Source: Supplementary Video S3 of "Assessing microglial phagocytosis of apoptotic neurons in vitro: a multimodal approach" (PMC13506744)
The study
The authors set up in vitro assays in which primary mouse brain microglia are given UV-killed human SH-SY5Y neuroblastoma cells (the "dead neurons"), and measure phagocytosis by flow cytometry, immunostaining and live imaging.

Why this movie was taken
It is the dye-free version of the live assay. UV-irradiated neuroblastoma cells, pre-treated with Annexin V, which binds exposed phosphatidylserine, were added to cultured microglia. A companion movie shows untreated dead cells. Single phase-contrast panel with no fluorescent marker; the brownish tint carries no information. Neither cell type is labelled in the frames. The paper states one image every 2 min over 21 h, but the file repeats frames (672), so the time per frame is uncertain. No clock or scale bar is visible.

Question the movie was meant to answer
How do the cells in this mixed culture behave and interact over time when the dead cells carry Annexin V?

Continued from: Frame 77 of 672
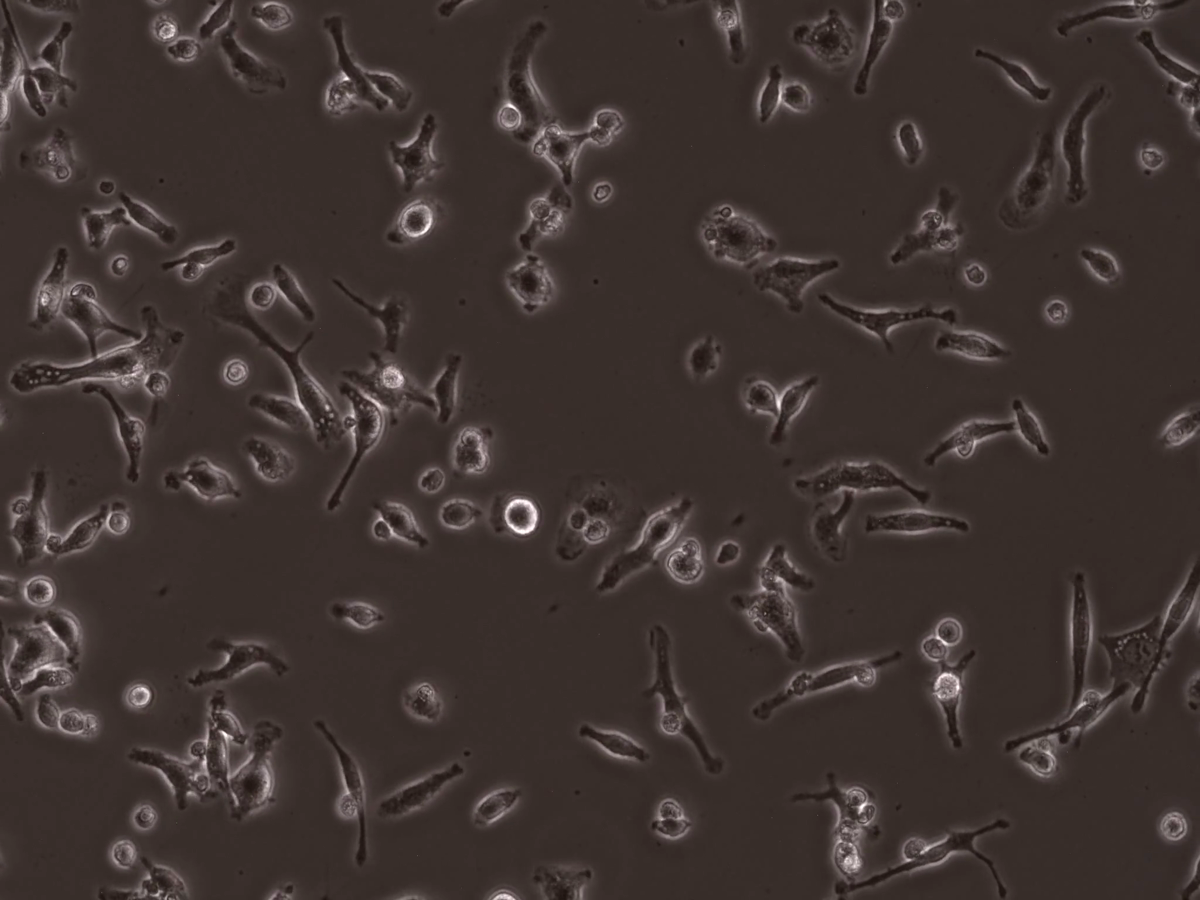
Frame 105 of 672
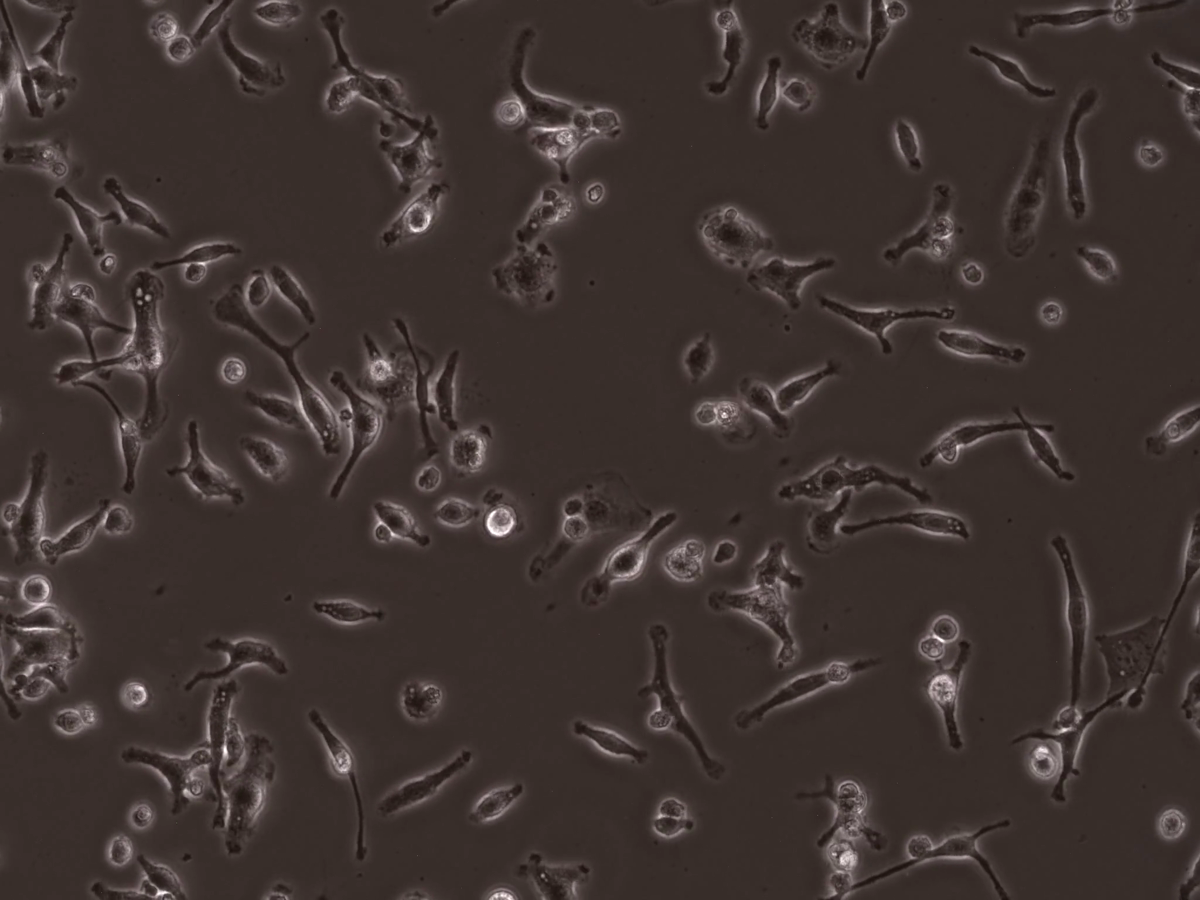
The microglia are migrating and repolarising more than they are taking up prey. A slender cell above the spreading cell with the bright body grows several competing arms, then keeps one axis and slides down between its neighbours as a long spindle. Its actin-driven protrusions probably compete until one adheres and the others retract. It gains no corpse.

The vacuolated cell fans a thin lamella to one side and trails a tail on the other, yet its round bodies keep sharp outlines and travel with it. They may be in phagosomes or firmly bound on top, with no visible digestion.

The bright round cell below the branched neighbour largely stretches into a spindle around its refractile centre, and the granular cell below also flattens, so adhesion continues. The brightest round cell shifts its skirt without spreading.

Near the lower right, a refractile body rounds up in the fork of a branched cell and stays there, suggesting retention but not engulfment. A granular cluster appears abruptly beside a microglial pair, probably delivered by the medium.

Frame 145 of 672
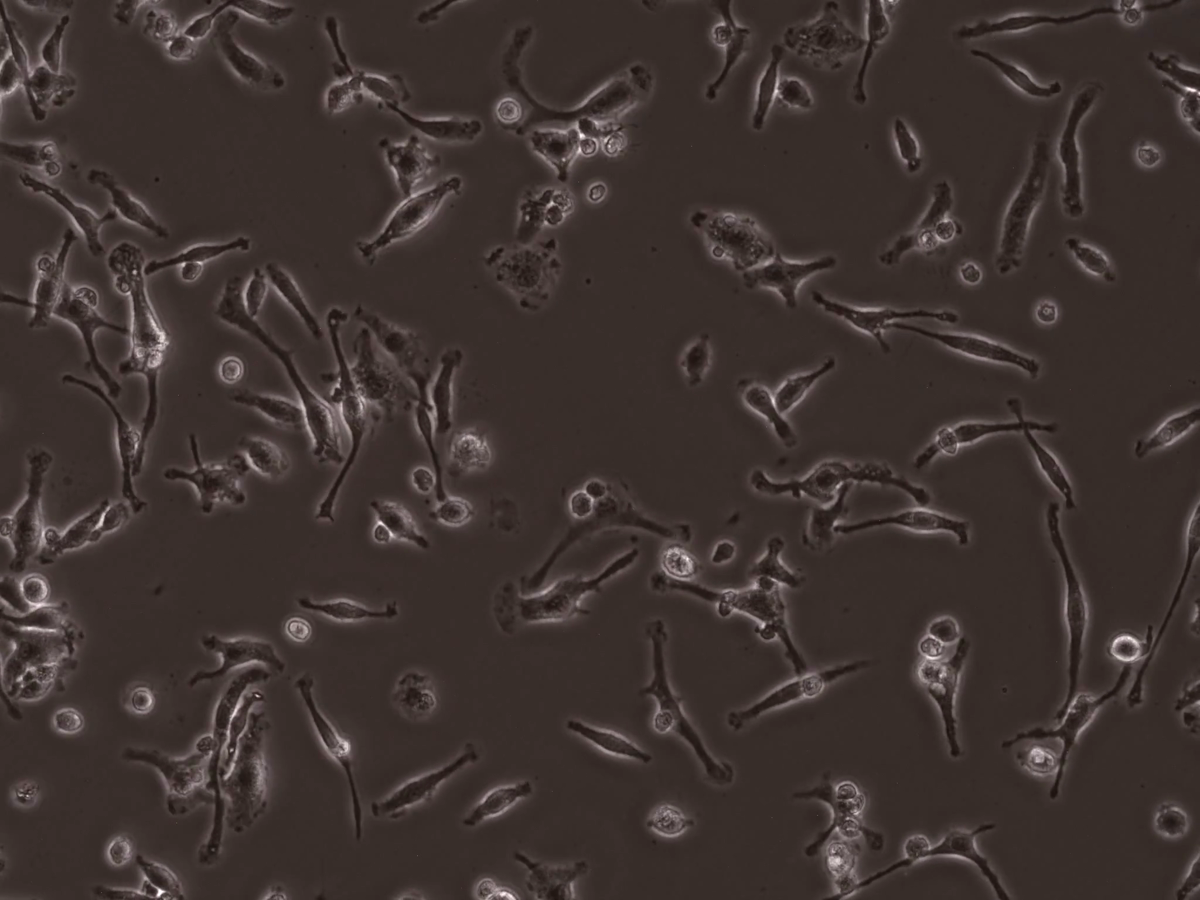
One cell appears to die during this interval, becoming potential new prey that no microglia visibly take up. The brightest round cell draws in its skirt, roughens and breaks into blebs, with fine strands around it. It then detaches, briefly touches the vacuolated cell and disappears, leaving only a faint trace where it had sat. This suggests apoptosis, probably with actomyosin-driven blebbing; its failed spreading may have been early adhesion loss. The vacuolated cell keeps the same two sharply outlined bodies, so the dying cell was more likely swept away than eaten.

The bright body over the spreading cell corrects my surface-held prey reading: it moves to that cell's margin and flattens into a spindle, so it was probably a living cell.

Adhesion is changing both ways. The bright centre of a spindle higher up flattens, while a broad, web-like cell at the far side rapidly gathers into a refractile ball. The granular cluster beside the microglial pair leaves early, so that contact was transient.

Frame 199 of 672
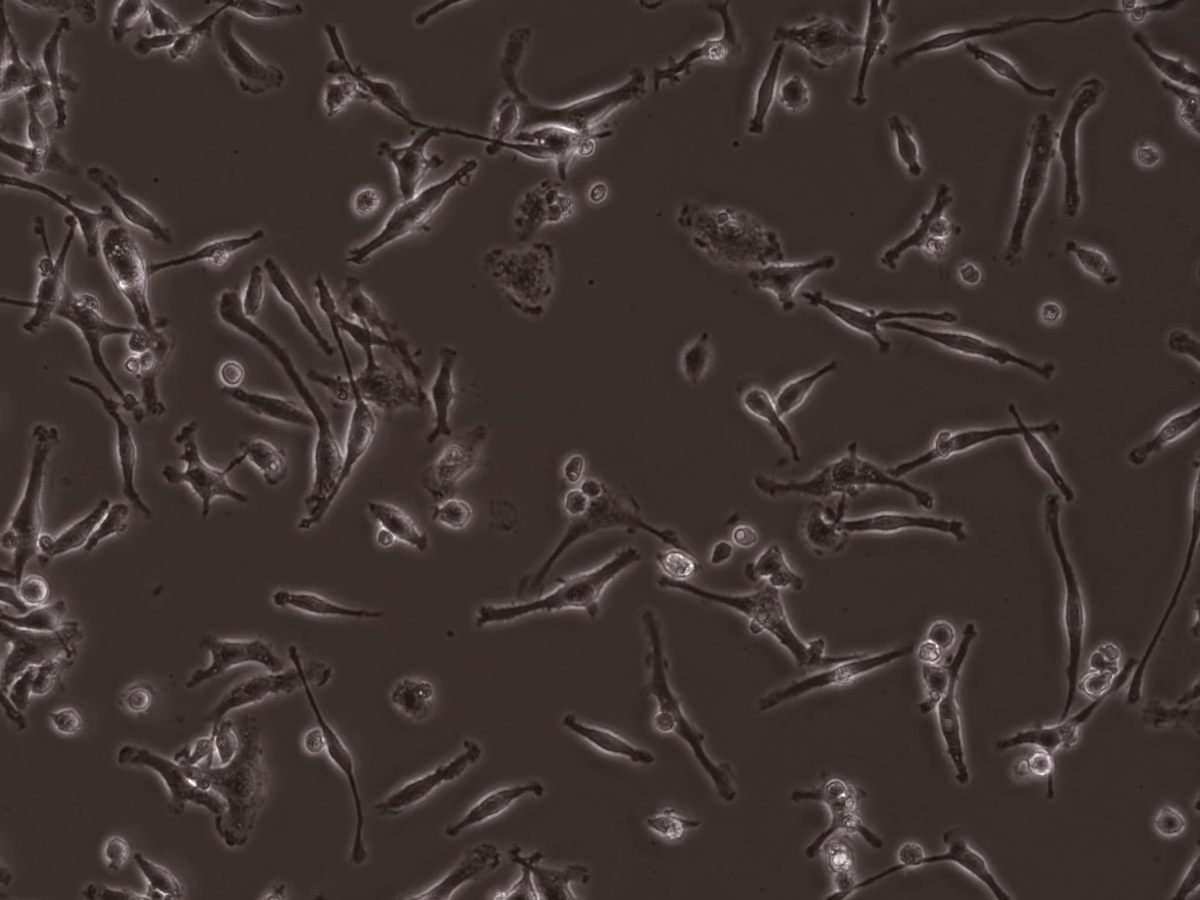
The microglia are extending and repolarising, and one keeps the prey it already holds without visibly digesting it. The vacuolated cell still carries its two sharply outlined bodies. Late in the interval one free body drifts past it without sticking, and another rests against the held pair in the final image; a single image cannot show that it is caught.

A slender cell near the top sends a long, thin process across to a triangular neighbour, probably by actin-driven protrusion, and still touches it at the end. Of the two round bodies beside that neighbour, only one remains distinct as the cell stretches, so uptake is possible but overlap could hide the other.

The bright ball beside the long process at the far side stays round, then elongates and becomes a cluster of unequal lobes. This could be apoptotic fragmentation, blebbing as the cell re-attaches, or division after mitotic rounding; without a nuclear marker I cannot choose.

The granular round cell near the dead cell's trace flattens late, so it is alive. Another cell withdraws its rear fan and becomes a spindle.

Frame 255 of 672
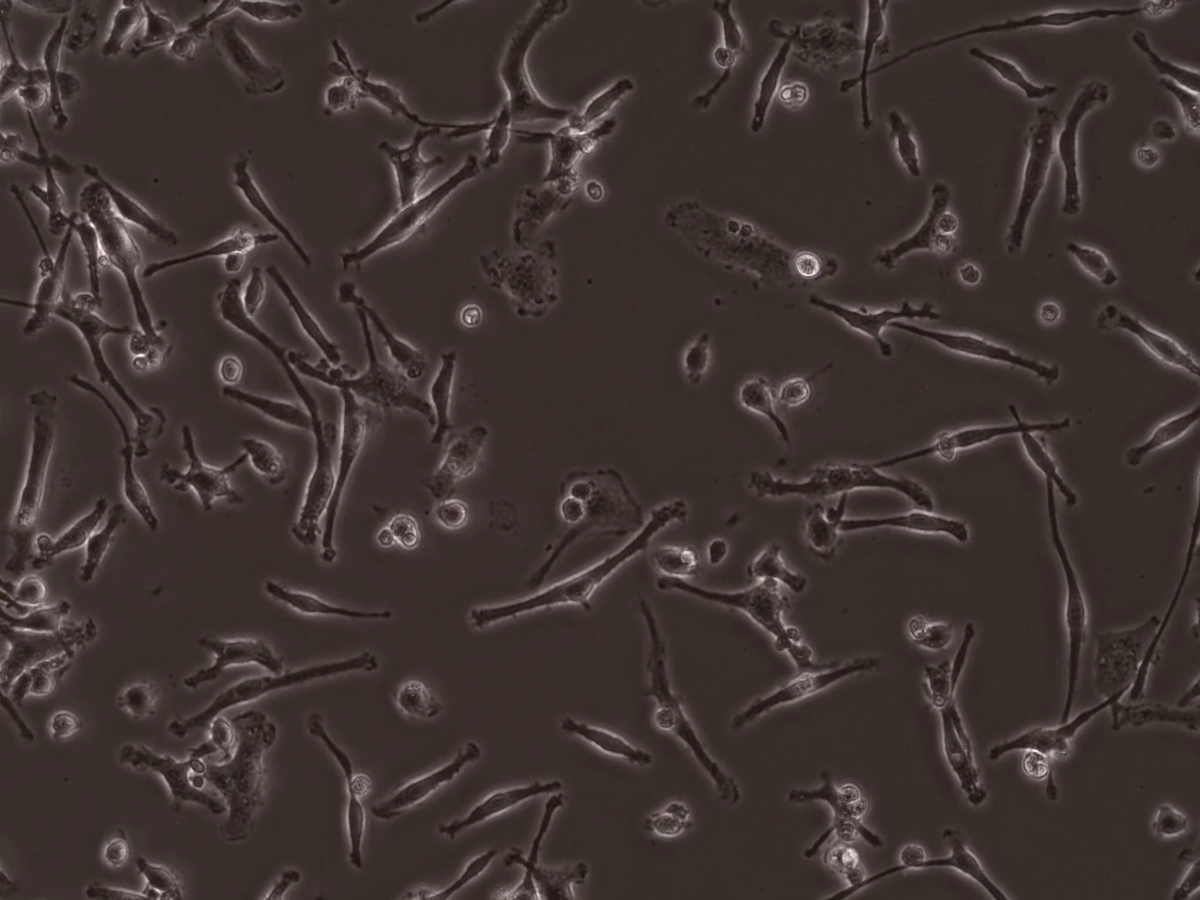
Several attached cells are rounding up in this interval, which may add new prey, while one rounded cell proves alive. At the far side, the lobed cluster loses its halo lobe by lobe, touches down and smooths into one flat granular cell on the same spot. The lobes were therefore probably blebs of a living cell regaining adhesion, not apoptotic fragments; ending as a single sheet also argues against a completed division.

The triangular cell beside the large granular one draws in its arms early and becomes a refractile ball. The granular cell then elongates and reaches it, so the ball lies over its tip. Probing or early capture are both possible, but the bright halo argues against completed uptake. An oval cell carrying a small round body suddenly turns rough and fringed, then becomes a lobed ball; apoptotic blebbing is possible, as is reversible contraction. One of a slender pair also rounds late, leaving a thin strand, as expected if actomyosin contraction outpaced adhesion.

The vacuolated cell spreads a broad lamella around its two sharply outlined bodies; the third body drifts off at once. Elsewhere, a slender cell migrates out of a crowd and meets a drifting round body, which then moves away uncaptured.

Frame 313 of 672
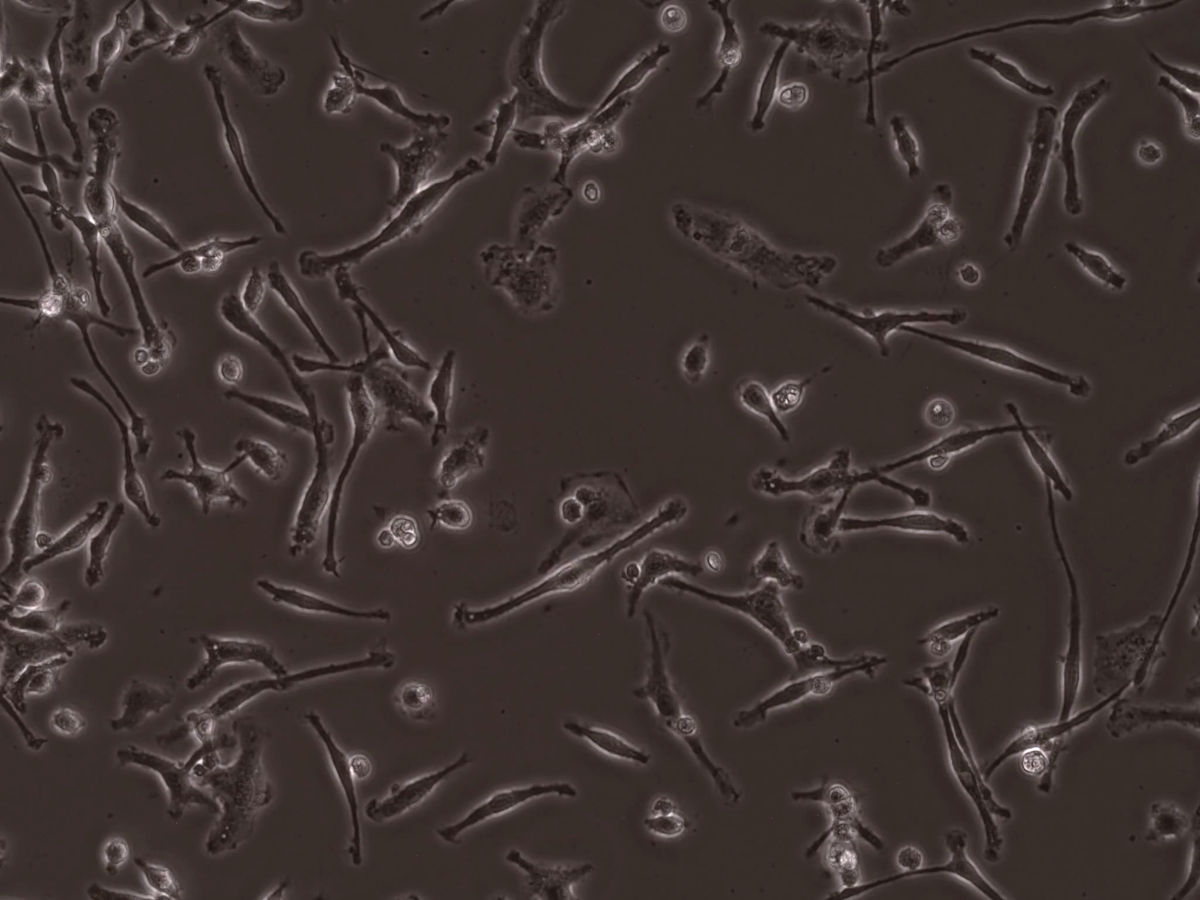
Microglia are re-spreading and migrating, and uptake candidates weaken more than they strengthen. The refractile ball at the large granular cell's tip is lost early, while that cell keeps its length, so the contact was probing or overlap rather than capture. The slender cell near the top thins and withdraws its process from the triangular neighbour.

The refractile cluster that the tailed cell left alone now flattens into a dark, branched cell with a round body at its edge. It was therefore a living cell, perhaps carrying small bodies, and not a clump of corpses that the tailed cell failed to eat. Two other rounded cells also flatten, one into a spindle bearing a small body, so rounding here is often reversible, probably through renewed integrin adhesion.

Other cargo is retained: the vacuolated cell still holds its two bodies, and the long granular cell at the left keeps a small cluster at its end while its bulge shifts toward the other. Firm binding or slow phagosome processing would both fit.

Conversely, a spindle lying across the far-left branched cell draws in its ends and becomes a rough, refractile ball at that cell's junction. Blebbing death or reversible contraction would both fit.

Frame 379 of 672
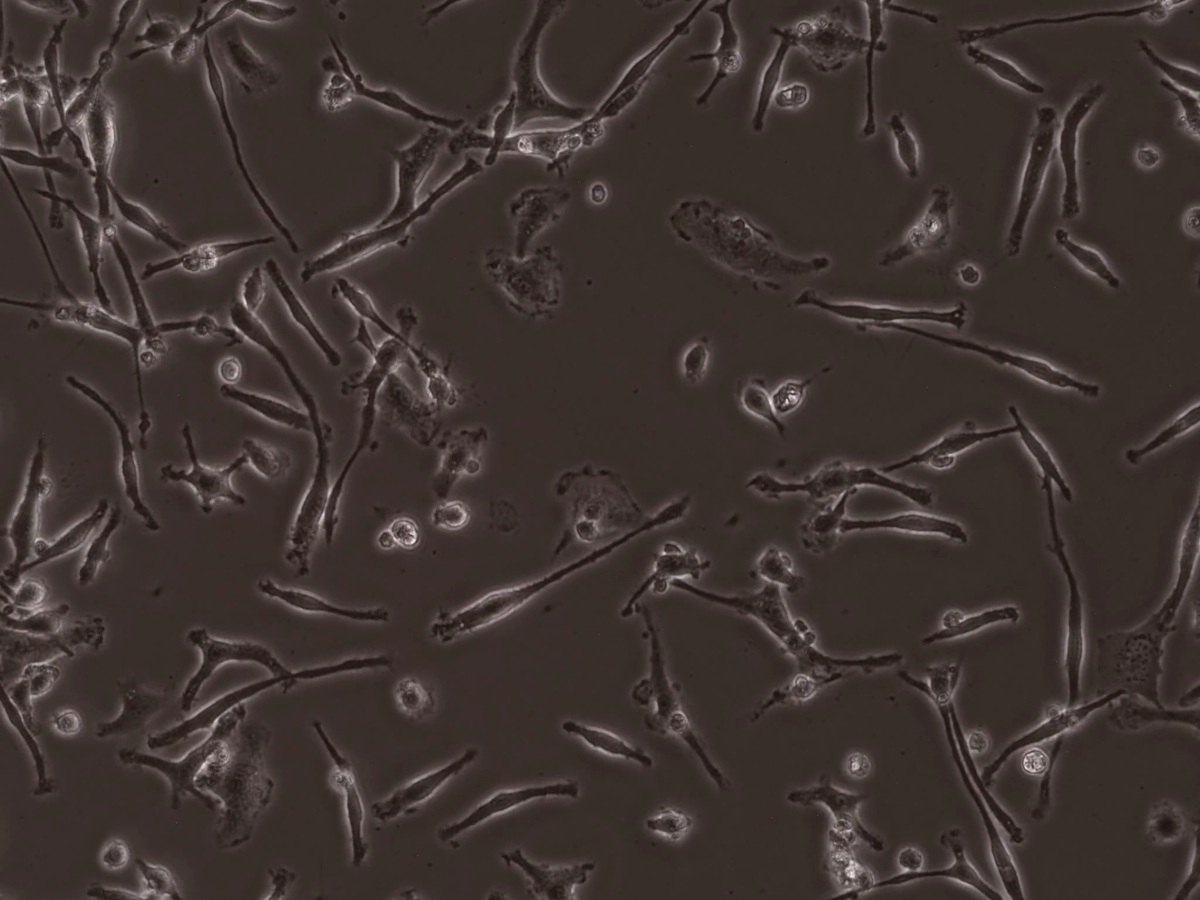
The microglia keep repolarising, and one takes a possible piece of prey from another. At the far left, the rough ball at the branched cell leaves early, while that cell stays attached and extends an arm to the cluster at the long granular cell's end. A granular lump then leaves the cluster with the arm, and the remaining bodies stay behind. Adhesion strong enough to win a tug between two cells would do this, whether the lump is engulfed or stuck on the surface.

The vacuolated cell flattens into a broad granular sheet, and its two bodies shift from its margin toward its centre. One loses its bright halo, but both remain countable. Deeper embedding or a change in focal height would fit, and digestion is not shown.

The slender cell in the lower left still carries its round body, which swings from its flank to over its outline and makes the cell seem to bulge. The same body has overlapped the cell before and come out again, so this supports tethering more than uptake.

A spindle bearing a round body beside a large branched cell suddenly contracts around it, leaving beaded strands. Other loose bodies pass through without being caught.

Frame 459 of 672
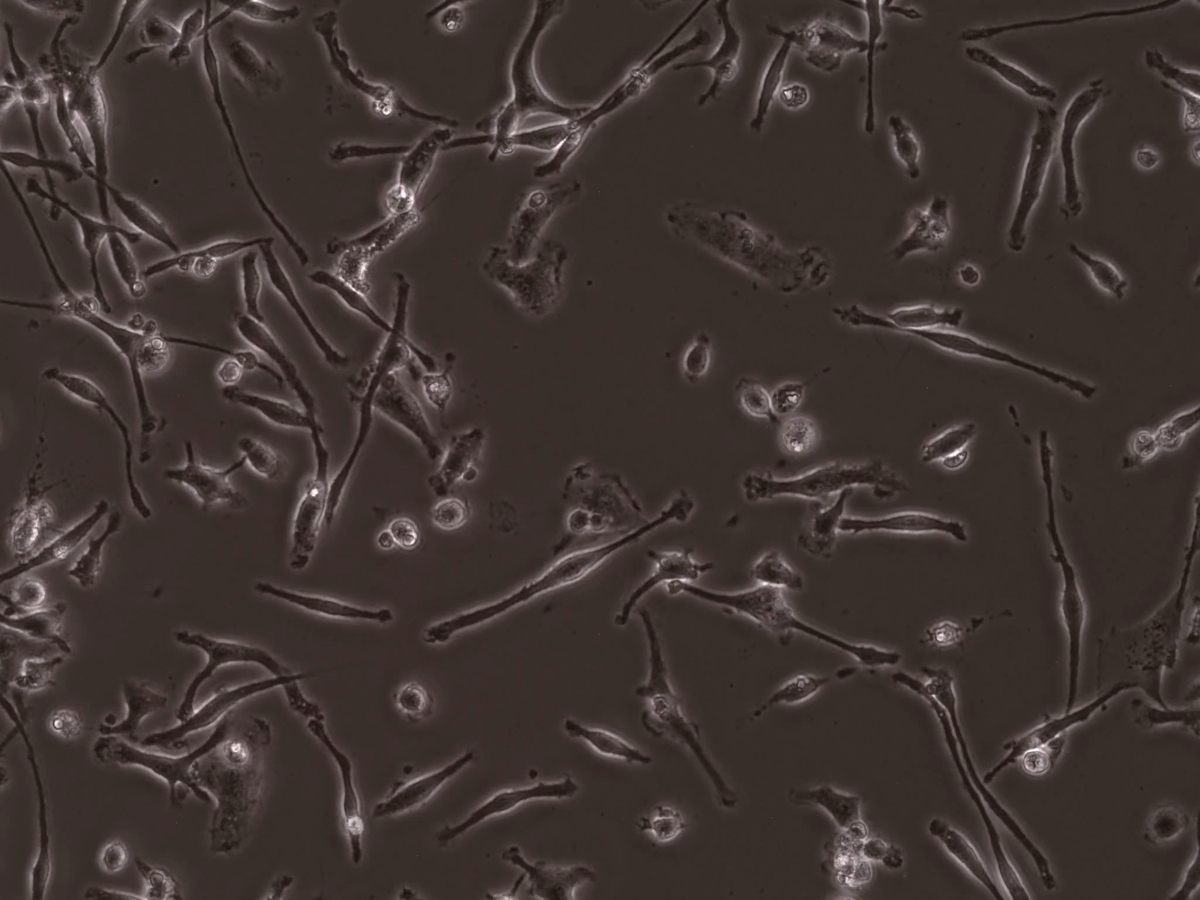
Several attached cells abruptly contract in this interval, adding possible prey faster than the microglia visibly take it up. On the right, the tapered cell at the head of a long neighbour rounds into a bright ball and then detaches, leaving only beaded remnants, while a spindle carrying a small round body collapses beside a beaded trail. Late on, a cell at the far left and a spindle near the upper crowd turn rough, refractile and fringed with fine strands. Strong actomyosin contraction against residual adhesions would leave such strands; early death is possible, but rounding can be undone, as the spindle beside the large branched cell shows by stretching out again around its round body.

The vacuolated cell keeps both bodies. The far-left arm carries its granular lump farther out. The slender lower-left cell's round body moves out to the flank and then over the cell near its tip, appearing as a bright spot. A surface tether sliding along the cell fits this better than a shrinking phagosome.

A granular ball drifts past the far-left branched cell and touches its junction in the last image, too briefly to call captured.

